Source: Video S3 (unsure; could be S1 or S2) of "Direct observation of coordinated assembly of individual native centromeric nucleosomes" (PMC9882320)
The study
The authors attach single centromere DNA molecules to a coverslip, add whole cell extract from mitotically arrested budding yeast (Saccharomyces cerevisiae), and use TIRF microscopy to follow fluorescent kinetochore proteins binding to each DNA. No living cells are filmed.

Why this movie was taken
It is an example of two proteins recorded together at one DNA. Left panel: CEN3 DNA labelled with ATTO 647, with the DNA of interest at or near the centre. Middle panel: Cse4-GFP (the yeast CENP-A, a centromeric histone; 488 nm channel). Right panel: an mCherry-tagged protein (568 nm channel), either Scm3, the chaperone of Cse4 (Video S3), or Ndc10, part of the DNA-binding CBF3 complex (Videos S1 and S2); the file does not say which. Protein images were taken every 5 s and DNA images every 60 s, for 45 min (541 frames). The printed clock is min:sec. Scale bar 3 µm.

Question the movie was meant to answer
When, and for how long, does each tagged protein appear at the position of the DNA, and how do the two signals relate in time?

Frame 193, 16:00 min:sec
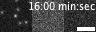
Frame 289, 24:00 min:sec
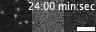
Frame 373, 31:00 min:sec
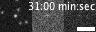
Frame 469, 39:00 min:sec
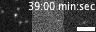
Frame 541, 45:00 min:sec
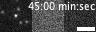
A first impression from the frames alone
Short bright episodes of Cse4 on top of one long occupancy last about as long as an isolated failed Cse4 visit. Seen (timings from the notes): Cse4-GFP stays on the central DNA from about 16:45 and has brighter episodes at about 20:50-22:50, 29:30-32:50 and 41:35-43:50, returning each time to a dimmer spot in the same place. These last about 2 to 3.3 min. The isolated earlier visit on the same DNA (08:05-10:15) lasted about 2.2 min. Inference: one Cse4 may be held stably while a second Cse4 comes and goes with the kinetics of an unstable visit, so the two copies would not be equally anchored. GFP photophysics, focus or replacement of molecules could give the same trace.

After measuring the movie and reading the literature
Centromere histone signal brightens twice, cause untested
On one centromere DNA molecule the histone Cse4 stays visible for 28 minutes, and in two of the three spells first noted it becomes about two to two and a half times brighter for 2 to 3.5 minutes; a second copy coming and going would explain this, but the movie cannot show it.

The cause of the brightening cannot be settled from these files. It would take two-colour Cse4, a laser-dose series, immobile single GFP and many DNAs; none is available here.

What is seen: on one CEN3 DNA, Cse4-GFP arrives at 16:45 and stays to the end, apart from a near-zero moment around 41:05. Of the three brighter episodes reported, two are clear: 20:50-22:55 at 2.2 times and 29:20-32:55 at 2.5 times the dim level. The third is only 1.4 times. The first minute is also bright, at 1.8 times. Two levels fit far better than one (126 BIC units) and three are not favoured. The times match Figure 2C right, so the red protein is Ndc10; episode 2 lies inside an Ndc10 visit and episode 1 does not.

The simplest reading is one visible Cse4 in the dim state and two in the bright one. The dim level equals the isolated visit in this movie (ratio 1.07) and the paper's bleaching gives mostly two steps. Several measurements go against it. The dim state itself ranges from 23 to 47. The rise in episode 2 is larger than one visit. In media-5 the isolated visits match the upper level instead, unless its panels are scaled differently. At the end of episode 2 Ndc10 dips and a neighbouring GFP visit ends within seconds to tens of seconds. The DNA spot also fluctuates on its own. Movement in the TIRF field and GFP photophysics therefore stay open.

The idea that the two copies are unequally anchored is untested. Equal lifetimes rest on two durations against one, with a ratio anywhere from 0.03 to 13. With a GFP bleaching median of 447 s, a single unreplaced GFP would last 1700 s with probability about 0.07, assuming exponential bleaching, so the 'held' copy may itself be exchanging.

Of three other movies with a long occupancy, none is a clean repeat: media-5 recurs but covaries with Ndc10, media-4 has one short burst, media-2 has none.

The nearest paper is the source, in preprint and journal form: it prints this trace, scores it as one ON pulse, and the passages I read do not discuss levels. Assembly by dimers is already proposed (Dechassa 2014 by title only). What remains new is a description of two levels on one DNA. I put two copies at about 45% and unequal anchoring at about 15%.

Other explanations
1. GFP photophysics (bleaching, dark states), about 25%. For: non-integer levels, near-zero gap at 41:05, GFP bleaching median 447 s. Against: sustained rises of 2-3.5 min; no comparable sustained upper level in media-2 or media-4.

2. Height, tether motion or conformation of this complex in the TIRF field, about 20%. For: the central DNA spot itself varies from about 0.65 to 1.25 of its mean, uncorrelated with other DNAs (a check plot); at the end of episode 2 central Ndc10 dips to near zero within about 10 s of the Cse4 fall and a neighbouring GFP visit (about 31:15-32:40) ends shortly before it (18 plots); media-5 GFP and Ndc10 drift together. Against: no GFP-Ndc10 correlation during the Ndc10 visit (r=0.06 fast, 0.08 slow).

3. Field-wide focus change, about 5%. Against: DNA spots |r|≤0.24, but these are one image per minute; the neighbouring mCherry spot is not brighter in episodes (19.7 against 16.7; 15.9 against 42.5), although it does rise near 16:45 and near 21:15.

4. Extra nonspecific Cse4 inside the same spot, about 5%; not excluded.

Turnover is compatible with any of these: one unreplaced GFP would survive 1700 s of imaging with probability about 0.07 if bleaching is exponential. The long signals in media-2 and media-4 also last to the end, about 29 and 24 min. This speaks against a single unreplaced GFP being the 'held' copy, though these are chosen examples.

Drift lowered late values in the fixed-position trace and is corrected.

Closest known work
Nearest opened: PMC9882320 and its journal version PMC10476280. Same: this very trace, two Cse4 copies at endpoint, brief visits before long ones. Left as new: only the description of two brightness levels within one residence, on one DNA.

Others opened by keyword: PMC6731319 (HJURP binds CENP-A:H4 dimers, so a tetramer needs two complexes or consecutive rounds; human, no single-molecule trace). PMC5404915 (two CAF-1-H3-H4 dimers meet on DNA; canonical histones, ensemble). PMC3983907 (argues for a stable one-Cse4 hemisome in vivo and cites hemisome-octasome switching; ensemble mapping). PMC11876619 (same assay, Cse4 N-terminal mutants; no level analysis in the hits).

Not available: Dechassa 2014 (PMC4027189), title seen in the reference list: Scm3 deposits a (Cse4-H4)2 tetramer through a Cse4-H4 dimer intermediate; the nearest concept, not tested against. PMC6125124 not opened (abstract only).

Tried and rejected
- Fixed-position trace: late levels depressed by drift; replaced by a DNA-tracked trace.
- Third episode as an equal upper level: rejected (1.38x; HMM gives 15 s).
- Ndc10 needed for the bright level: rejected here; episode 2 lies within an Ndc10 visit, episode 1 has none (-2.5±1.8).
- Three discrete levels: not favoured by BIC.
- Lifetime comparison: too few events.
- Scm3 as the right-hand protein: rejected by match to Figure 2C.
- Spliced or repeated frames: none; DNA image is held 12 frames by design.
- Changed from my first draft: neighbouring spots are not wholly silent (see rivals), and 'repeats in 2 of 3' is narrowed to 0 clean.

